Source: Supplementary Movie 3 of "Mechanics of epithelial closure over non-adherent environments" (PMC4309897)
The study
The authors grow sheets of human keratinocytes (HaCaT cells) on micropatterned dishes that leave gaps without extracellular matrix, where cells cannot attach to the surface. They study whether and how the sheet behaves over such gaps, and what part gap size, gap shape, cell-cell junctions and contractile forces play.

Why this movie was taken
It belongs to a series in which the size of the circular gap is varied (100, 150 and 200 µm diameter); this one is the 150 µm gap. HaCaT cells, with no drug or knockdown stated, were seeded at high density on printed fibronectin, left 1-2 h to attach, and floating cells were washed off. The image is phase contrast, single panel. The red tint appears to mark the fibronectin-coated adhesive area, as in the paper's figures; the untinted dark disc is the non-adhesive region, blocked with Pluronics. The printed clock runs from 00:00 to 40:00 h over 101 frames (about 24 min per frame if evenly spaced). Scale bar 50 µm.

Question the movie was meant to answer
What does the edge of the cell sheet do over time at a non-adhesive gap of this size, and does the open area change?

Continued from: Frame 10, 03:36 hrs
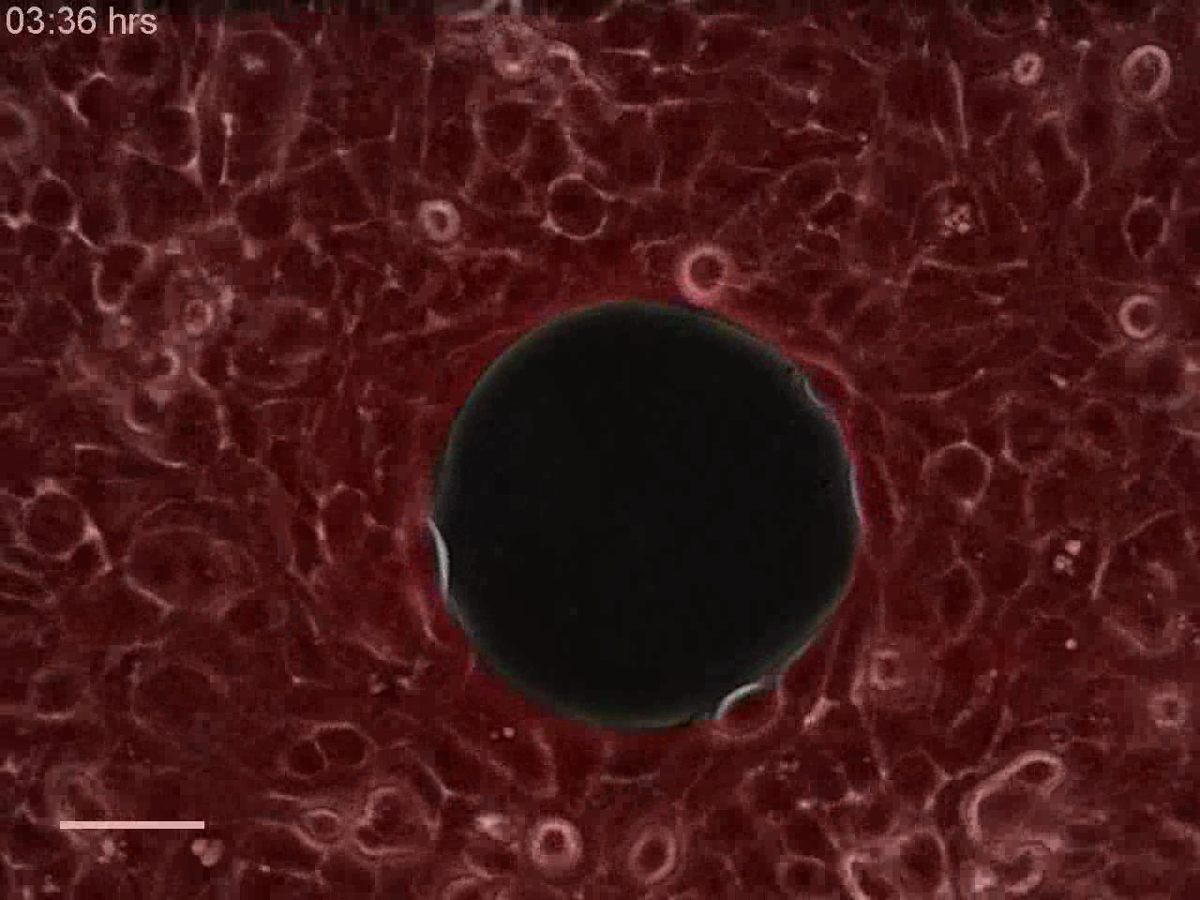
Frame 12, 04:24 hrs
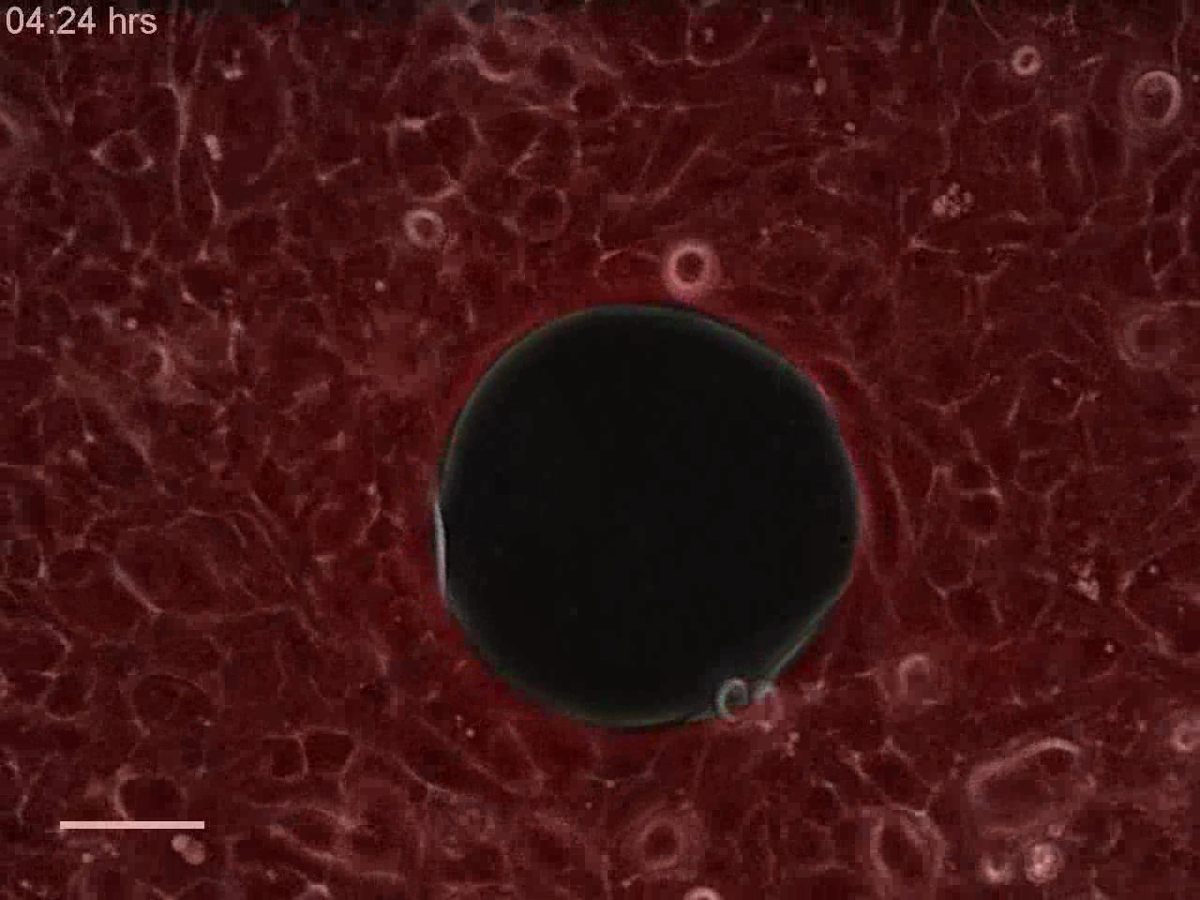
A rim keratinocyte is probably dividing at the lower right. The bulge there draws into a bright sphere about 15 µm across by 04:00, and by 04:24 two smaller round bodies sit side by side at the edge. Rounding and then splitting within about 50 minutes fits mitosis, in which the cortex stiffens, matrix adhesions loosen and a contractile ring cuts the cell in two. Fragmentation of a dying cell could look similar, so whether both bodies re-spread will help decide. My earlier reading of this bulge as a protrusion was therefore probably wrong.

Elsewhere the rim continues to withdraw from the Pluronics: the small lips at the right and upper right disappear by 04:00, and the left sliver thins. Behind it, several rounded cells left and right of the gap lose their halos, probably by spreading into a flatter sheet. The open area is essentially unchanged.

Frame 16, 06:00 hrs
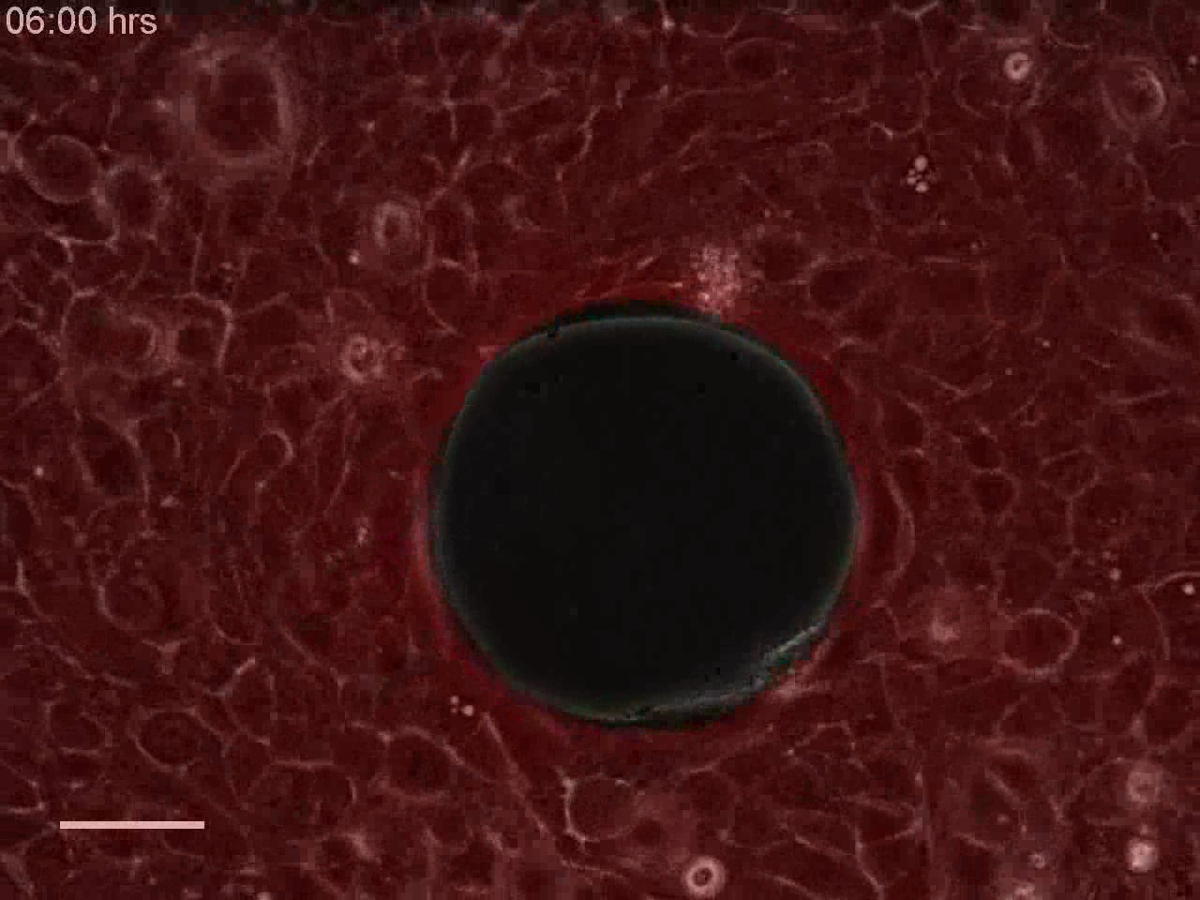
The lower-right rim is probably taking back its dividing cell and pushing a thin apron over the Pluronics. By 04:48 the two round bodies have lost their outlines and a smooth bright strip lies along the edge. Re-spreading daughters would explain this and strengthen the mitosis reading, though neither can be followed individually. By 05:12 the strip is a ragged, textured lip that reaches several micrometres over the gap and persists to 06:00. With nothing to grip, it is probably held by anchored cells behind it. A similar, narrower margin appears at the top by 05:36, although a phase halo could mimic it.

The round cell above the gap is probably dying: still smooth at 05:12, it becomes a cluster of granules by 05:36, which has loosened but still holds together at 06:00. Apoptotic fragmentation fits this.

The left sliver fades into the rim, as at earlier withdrawals. These local gains leave the gap essentially open.

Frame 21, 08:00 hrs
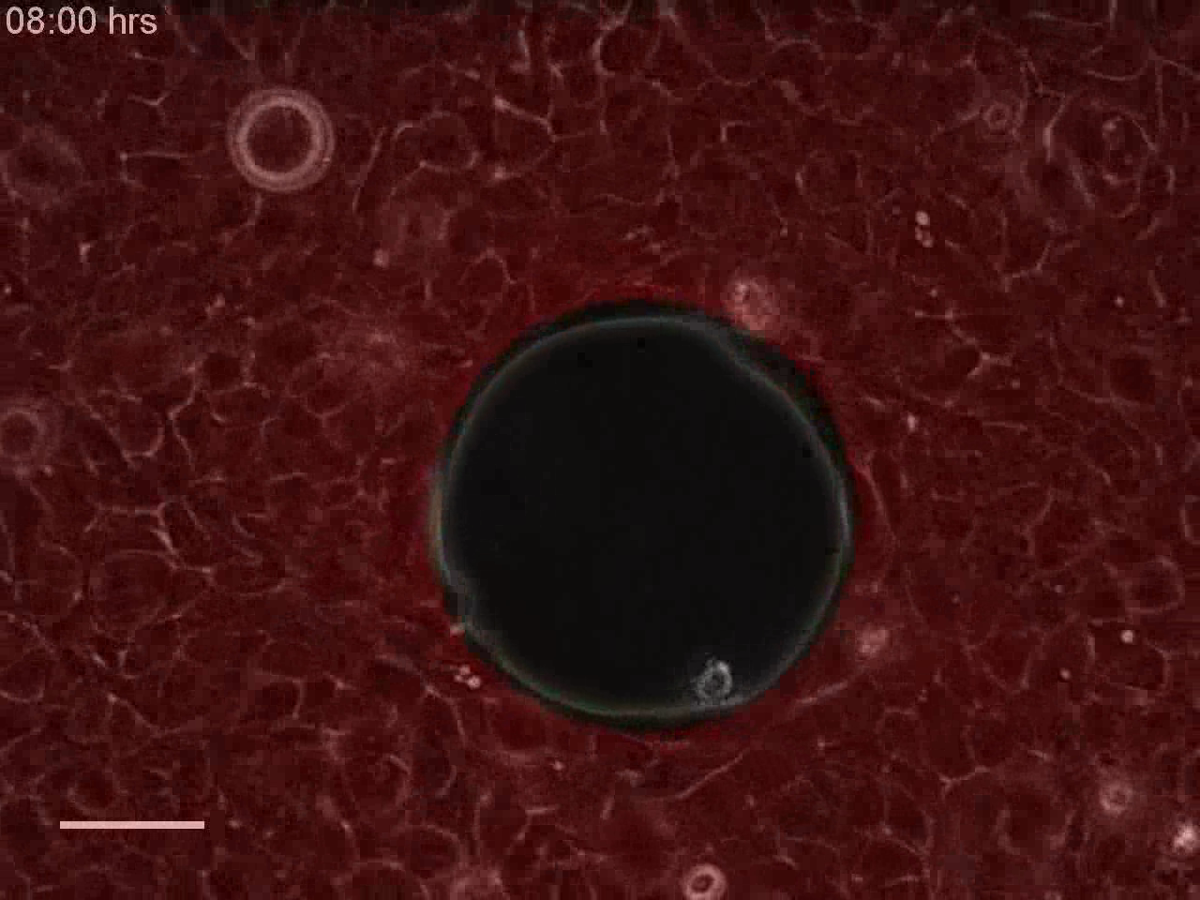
The sheet is now probably extending a continuous free margin over the Pluronics. Along the top and upper right, its bright edge has moved inward from the fibronectin boundary since 06:48, by about 10 µm at most. A local bulge there is distinct at 07:36 but blends into a smoother front by 08:00, as does a small one at the lower left. Cortical or junctional tension along the edge probably evens out such bulges; a shared actin cable is possible but unlabelled. The open area shrinks only slightly, and much of the rim shows just a narrow margin that a phase halo could exaggerate.

The lower-right apron did not last: it becomes a granular, rounded body by 06:24, shifts roughly 30 µm along the rim and then stays put. That weakens my re-spreading-daughters reading and makes a poorly attached or dying cell more likely. Above the gap, the loose granules have drawn back into one compact body that shifts along the rim, perhaps a corpse carried by the cells beneath.

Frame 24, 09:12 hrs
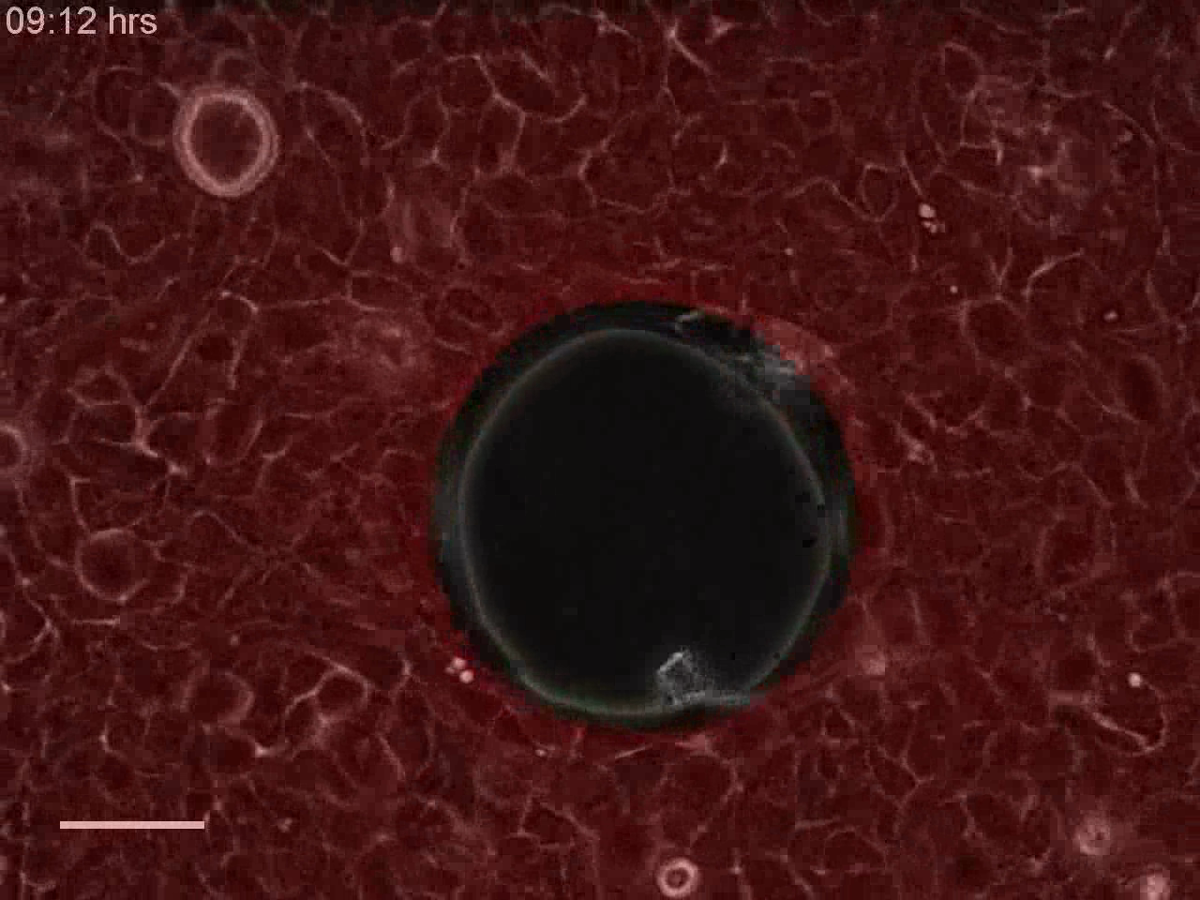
The sheet is now clearly advancing over the Pluronics as a suspended margin. From 08:24 to 09:12 the free edge moves inward on most sides, by roughly 5-8 µm at the left and right, and the uncovered part of the disc falls from about 85% to about three-quarters, the fastest loss so far. The margin is about 10 µm wide in many places and wider at the upper right, too broad for a phase halo alone. With no matrix to grip, the edge is probably advancing through forward protrusion and tension along the rim, while anchored cells hold it from behind. Its smooth, nearly circular front and the loss of the small lower-left bulge fit shared edge tension, but do not prove an actin cable.

The bottom edge lags. The granular body there becomes angular and shifts about 10 µm along the rim, so it is not parked, as I had said. At the upper right, the other granular body spreads into streaky material over the widened margin, perhaps debris carried by moving cells or a cell still attached to them. Attached cells behind keep changing shape without visible tears.

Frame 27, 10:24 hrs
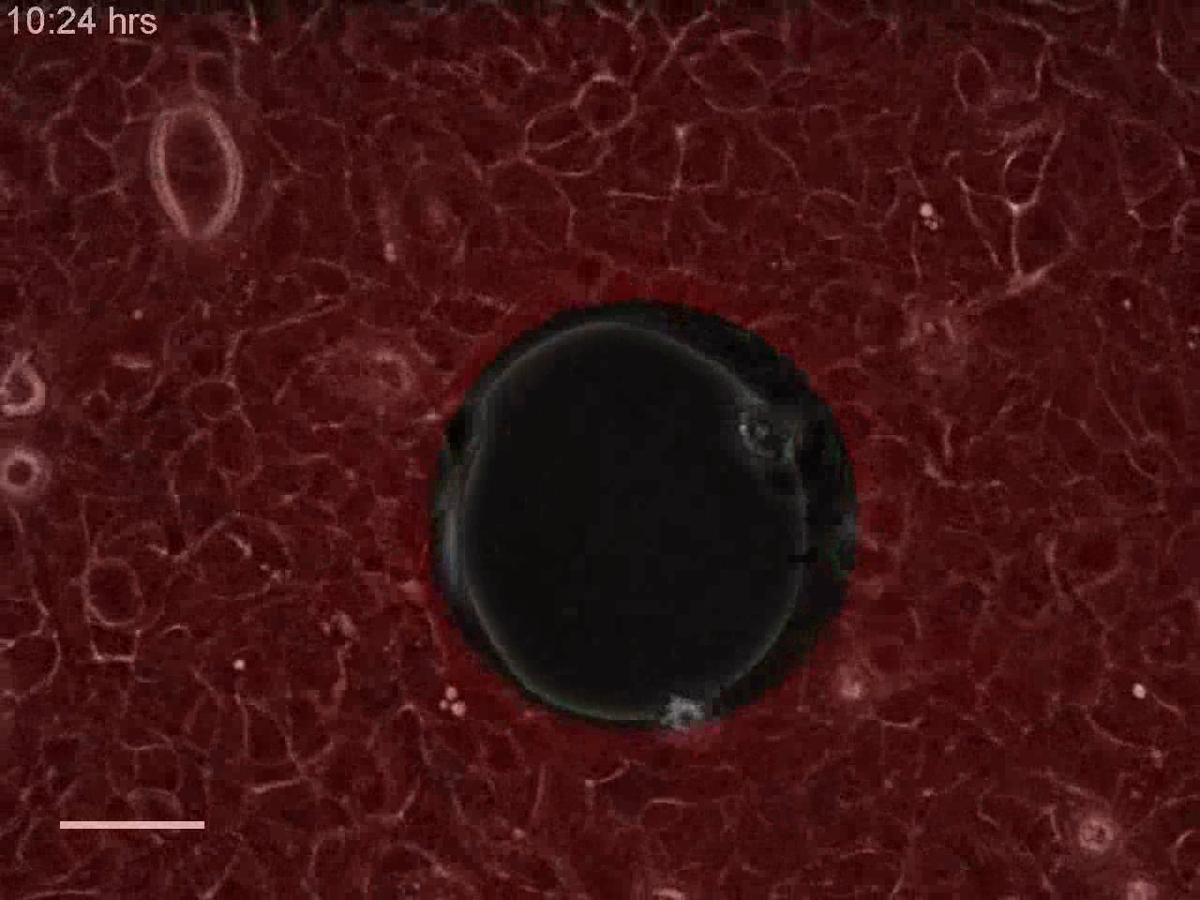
The suspended margin is now giving way on one side while it advances on another. Its right side moves inward by about 5-7 µm and is nearly 20 µm wide. At the upper left, a dark, rounded swelling or hole appears behind the free edge at 10:00 and pushes it inward; by 10:24 the edge there has fallen back by about 8 µm, nearly to the fibronectin. A small tear, or a cell swelling and coming loose, could release tension locally in this way. The top and bottom also give back a few micrometres, so about three-quarters of the disc stays uncovered and the opening is slightly taller than wide. A uniformly tightening rim would not do this alone; local differences in how anchored cells hold or feed the margin probably matter too.

The upper-right granular material gathers into a compact body by 09:36, travels along the margin, then moves inward to sit at the free edge by 10:24. Its travel suggests that margin cells carry it, though it could be a live rounded cell. The lower granular body instead shrinks back against the rim, probably pulled in by its neighbours.

Behind the gap, a ring-like structure, perhaps a fluid-filled dome, stretches into a lens, consistent with uneven stresses in a moving sheet.

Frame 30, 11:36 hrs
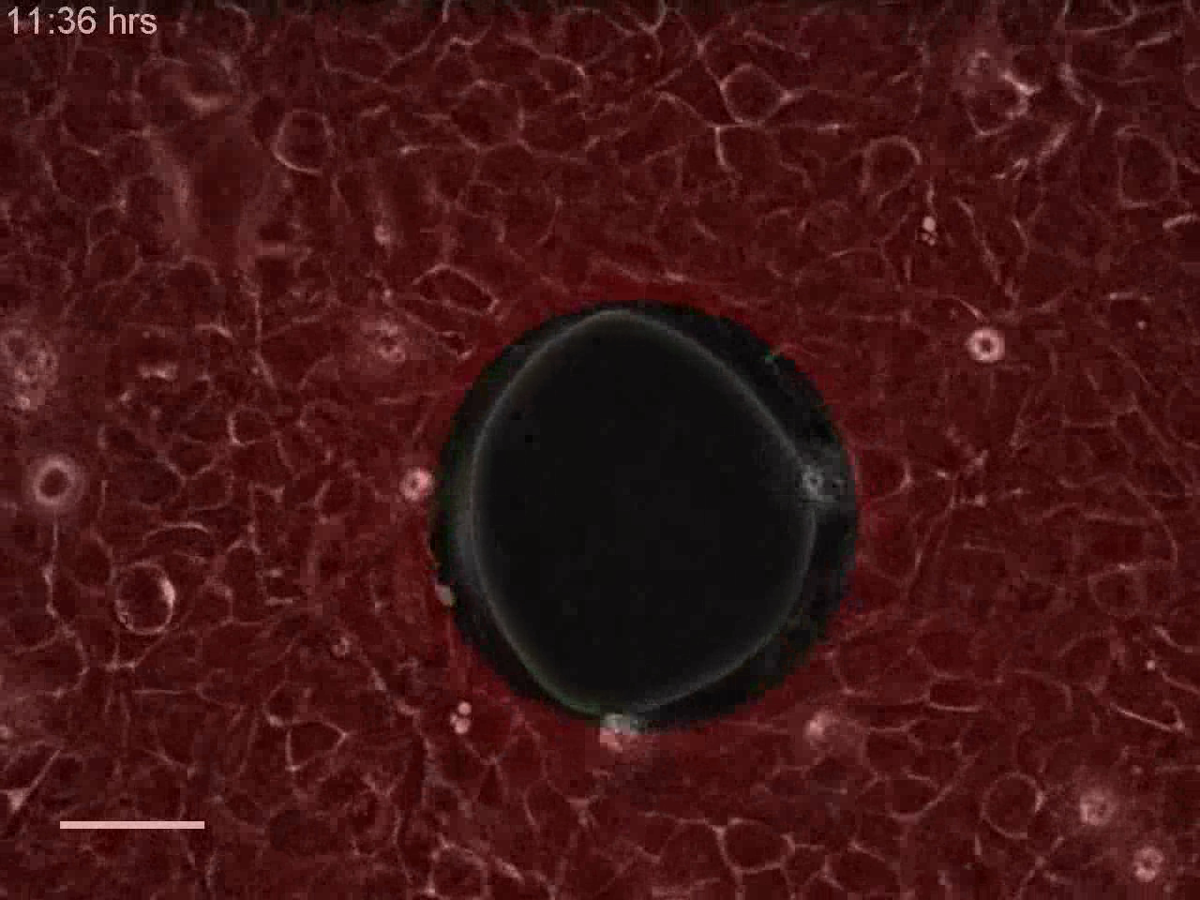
The free margin is probably redistributing tension rather than closing the gap. The left edge gains about 5 µm, while the right edge gives back a similar distance and the top recedes slightly, so the open area hardly changes. Between corners at the top, right and bottom, the edge straightens, especially at the upper right and lower left. A tense, contractile rim pinned or pulled outward at those points would do this, although cells crawling behind it could pull unevenly too.

The right and bottom corners coincide with the two granular bodies, which shift roughly 25 and 23 µm in the same rotational sense. Margin cells probably carry them; whether they hold the edge back is unclear. The right one moves back outward with its corner, so its earlier inward shift was temporary.

Behind the gap, the lens-like structure shrinks to a rounder ring by 10:48 and is gone by 11:36, leaving a diffuse patch. A fluid-filled dome deflating fits this and strengthens that reading.

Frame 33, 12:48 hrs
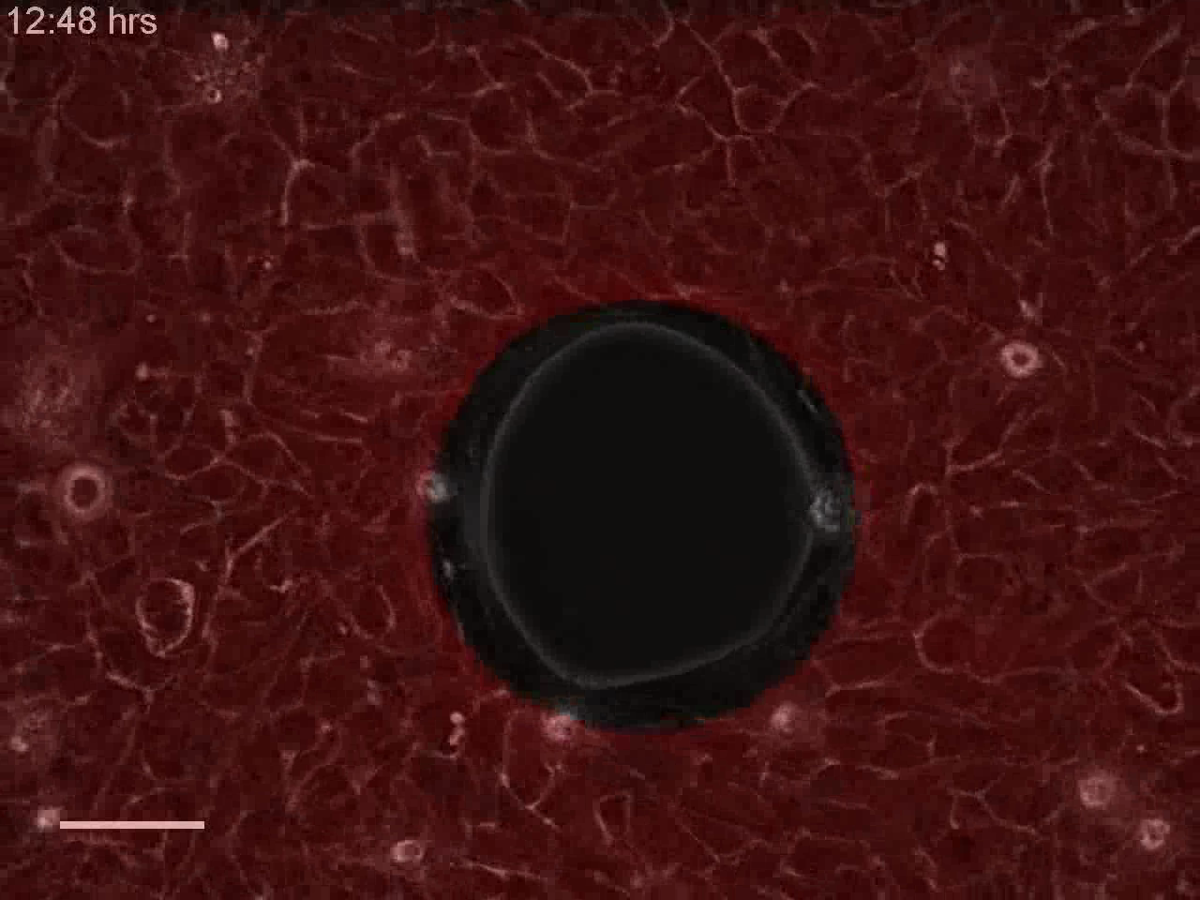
The suspended margin is gaining ground again, mostly at the previously lagging bottom, where the free edge moves inward by about 11 µm. The left and top gain roughly 4 µm each and the right barely moves, leaving about two-thirds of the disc open. The top corner rounds off, as expected if edge tension smooths sharp bends, while blunt corners remain at the right and lower left.

The lower granular body moves inward by 12:00, then slides back onto the fibronectin as the edge pulls clear. It may have been a local tether, but the corner persists without it, so uneven pull from anchored cells is more likely.

Left of the gap, rounded cells are carried about 7-10 µm toward it, one now straddling the fibronectin boundary, while one right of the gap moves away. Attached cells beneath probably carry them in a shared drift, which would feed the left margin and drain the right. That supports supply from behind, alongside rim tension.

